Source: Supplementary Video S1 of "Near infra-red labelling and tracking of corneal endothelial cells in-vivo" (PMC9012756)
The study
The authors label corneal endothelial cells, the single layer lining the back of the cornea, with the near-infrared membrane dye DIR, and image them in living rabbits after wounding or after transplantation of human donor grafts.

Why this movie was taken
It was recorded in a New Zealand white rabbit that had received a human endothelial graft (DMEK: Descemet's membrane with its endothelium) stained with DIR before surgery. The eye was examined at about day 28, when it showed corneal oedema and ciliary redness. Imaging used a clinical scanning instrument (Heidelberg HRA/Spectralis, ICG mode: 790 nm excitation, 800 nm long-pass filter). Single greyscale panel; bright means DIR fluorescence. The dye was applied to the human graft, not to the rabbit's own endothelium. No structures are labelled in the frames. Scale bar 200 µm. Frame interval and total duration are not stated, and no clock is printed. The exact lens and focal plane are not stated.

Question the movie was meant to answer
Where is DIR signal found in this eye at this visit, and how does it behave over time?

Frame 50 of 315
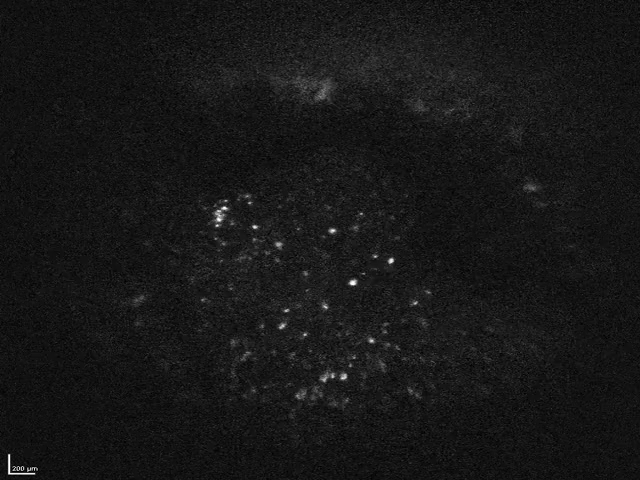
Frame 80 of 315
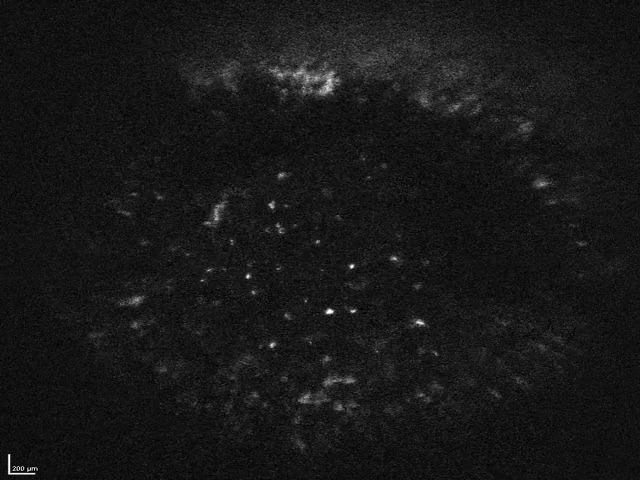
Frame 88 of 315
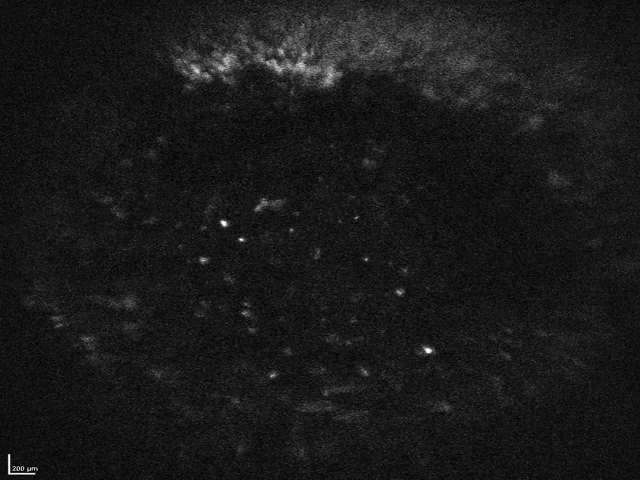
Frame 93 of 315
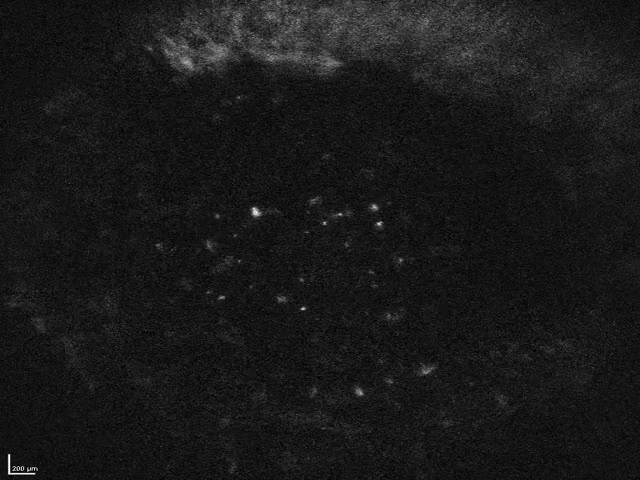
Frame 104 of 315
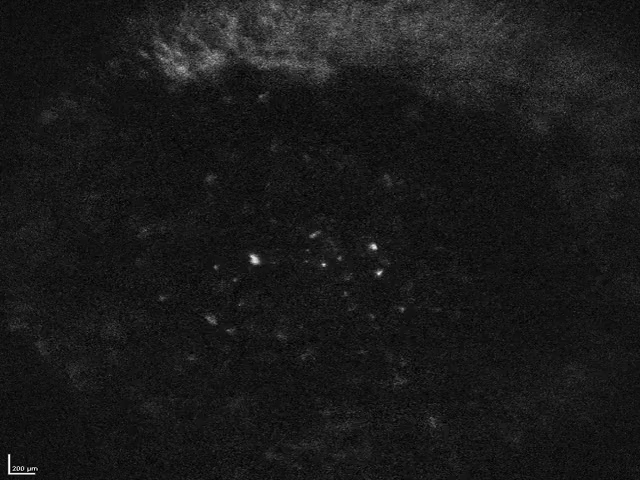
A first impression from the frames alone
DIR-bearing bodies trace a depth profile of aqueous flow: zero at a fixed layer, fastest next to it, slower beyond. Seen: points are fixed around frames 50-75; compact bodies then move at about 35 µm per frame near 83-88 and at about 18 µm per frame near 93-102, while peripheral tissue barely translates. Established: in models of an upright eye, thermal convection has a no-slip wall, a near-wall maximum and a turning region. Inference: graft-derived label could act as an unplanned flow tracer in an inflamed, grafted eye. The brightest body is repeatedly passed by fainter or hazier ones, which does not fit simple settling in which larger particles sink faster, although brightness is a poor proxy for size.

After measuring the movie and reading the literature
Drifting graft cells reveal layered eye-fluid flow
In one rabbit eye rejecting a dyed corneal graft, loose glowing bodies drift down the image at speeds that rise from near zero at the inner corneal surface to a maximum a few tenths of a millimetre behind it; they also appear slower deeper, but that part is less certain.

One limit first. The claim that flow is slower deeper needs the same bodies to keep their speed while focus moves deep. I ran that test and it went partly against the claim: 4 of 5 bodies followed across frames 90/92 slowed, and one kept 4.6 px per frame. One of the four is probably two bodies joined. Two other tests cannot be run on this movie: changing corneal temperature, and changing posture.

What is secure is the layer next to the wall. When a graft is rejected, its cells round up and come loose; the authors describe circulating labelled cells in this eye and stop there. The operator swept the focus while recording, and fixed points give a magnification that recovers the sweep. These points form a bowl open towards the moving bodies (103 points, rho 0.90), as the back of the cornea would. The frames are unlabelled, so this is inferred.

After tissue registration, 100 of 170 central tracks drift down the image, 70 stay put and none rise. Movers close to the wall have a median of 1.7 px per unique frame (19), those at middle depth 4.45 (37, about 33 µm) and those deeper 2.1 (17, about 15 µm). All 19 near-wall movers are slower than the middle median. The rising limb appears in both opposite focus passes. Six of six bodies seen before, during and after the wall came into focus held their own speeds, gliding over fixed points. Shuffling frames removed all movers and reversing time reversed them, although counts depend on the linking prior.

The deep slowdown is seen in 17 of 17 deep movers and, in a second stretch, 27 of 27. Whether depth, time or registration causes it remains partly open; I favour depth at about two in three.

Settling as the main cause is unlikely: depth matters far more than brightness, though brighter bodies were somewhat faster near the wall (rho 0.54). The first reader's argument that the brightest body is overtaken did not hold up. The lateral prediction of a curved wall was met in only one of three slices.

Thermal convection is inferred. Models have fluid falling beside the cool cornea, but frame rate and posture are unreported, and no return stream was shown. The maximum also lies nearer the cornea than a simple full-chamber cell predicts, if the corneal radius is 7 mm.

Convection in the eye is textbook, and simulated profiles exist. What is left as new is a measured near-wall profile in one living, grafted eye. A repeat with recorded focus, frame rate, posture and corneal warming would decide the driver.

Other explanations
1. Flow changed in time while focus changed. Frames 40-88: excluded by 6 of 6 steady bodies and coexisting speeds, 0.03. Frames 90-93: not excluded; 4 of 5 tracks slowed, one stayed at 4.6, 0.2 as the main cause of the deep slowdown.
2. Eye, camera or magnification motion. Registered fixed points stay near -0.15 px/frame in the low-index slices; 0.02 near the wall, about 0.1 at frames 90-104 where magnification and vertical shift change quickly. From frame 146 jumps and whole-field drift dominate; not used for the profile.
3. Sedimentation. Free settling should not give a broad zero-fast gradient; standardised effects are index 0.64, radius squared -0.30, log brightness 0.20 (t 2.4). As main cause 0.04; a small settling part near the wall is possible (rho 0.54, n=19).
4. Non-thermal flow, including secretion and outflow, stirring by eye movement, or a density current of shed cells: not excluded, 0.3.
5. Cell crawling: tens of µm per frame in one shared direction argue against it, below 0.01.
6. Linking artefact: shuffle and reversal exclude it as the source of downward motion, but identity swaps occur (at least one likely among five).

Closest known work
Nearest opened: PMC6089426 (passages), a simulation in which aqueous climbs the warm iris and falls beside the cool cornea with a no-slip wall. Same: direction and wall condition. Differs: computed, human, no measured profile.
PMC9017480 (passages): simulated standing-eye vortex, maximum 0.65 mm/s. PMC5260046 (passages): simulated upright eye, maximum about 0.96 and mean 0.25 mm/s. 33 µm/frame would match 0.25-0.96 mm/s at about 8-29 frames/s, but the rate is unknown, so this is no test.
PMC3854646 (passages): particle velocimetry in enucleated rabbit eyes with pumped inflow; temperature gradient left for future work. Same: rabbit, tracer velocities. Differs: not living, driven flow.
PMC10866882 (passages): simulation, buoyancy important, corneal wall shear.
PMC9012756 (source, opened): circulating cells only. Heys and Barocas 2002, cited in PMC5260046, not opened.
Left as new: a measured near-wall speed profile against focus in one living, rejecting eye. Ten searches found no such measurement, but they cover only open papers' titles and abstracts.

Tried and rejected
A whole-flow slowdown during frames 48-72, suggested by bends in strip plots, was rejected for those frames by 6 of 6 steady bodies. The same test at frames 90/92 did not reject a change in time, so my earlier stronger claim for the deep slowdown was narrowed. A simple local-maximum follower switched between bodies. The first, unregistered linker missed fast bodies near frames 40-46. One registration script failed. A return stream in frames 146-315 was sought: some upward tracks (232-247, 303-315), but whole-field drift explains at least the first and tissue reference is lost. Bodies crossing frames 36-39 gave no test of the earlier slow stretch, because tracks start at frame 36. Distance from the fitted curved wall ranks speed better than index alone (rho 0.66 against 0.55), but quadratic and cubic profiles fit only roughly (RMS 0.80 and 0.73 px/frame against 1.19 for a constant).

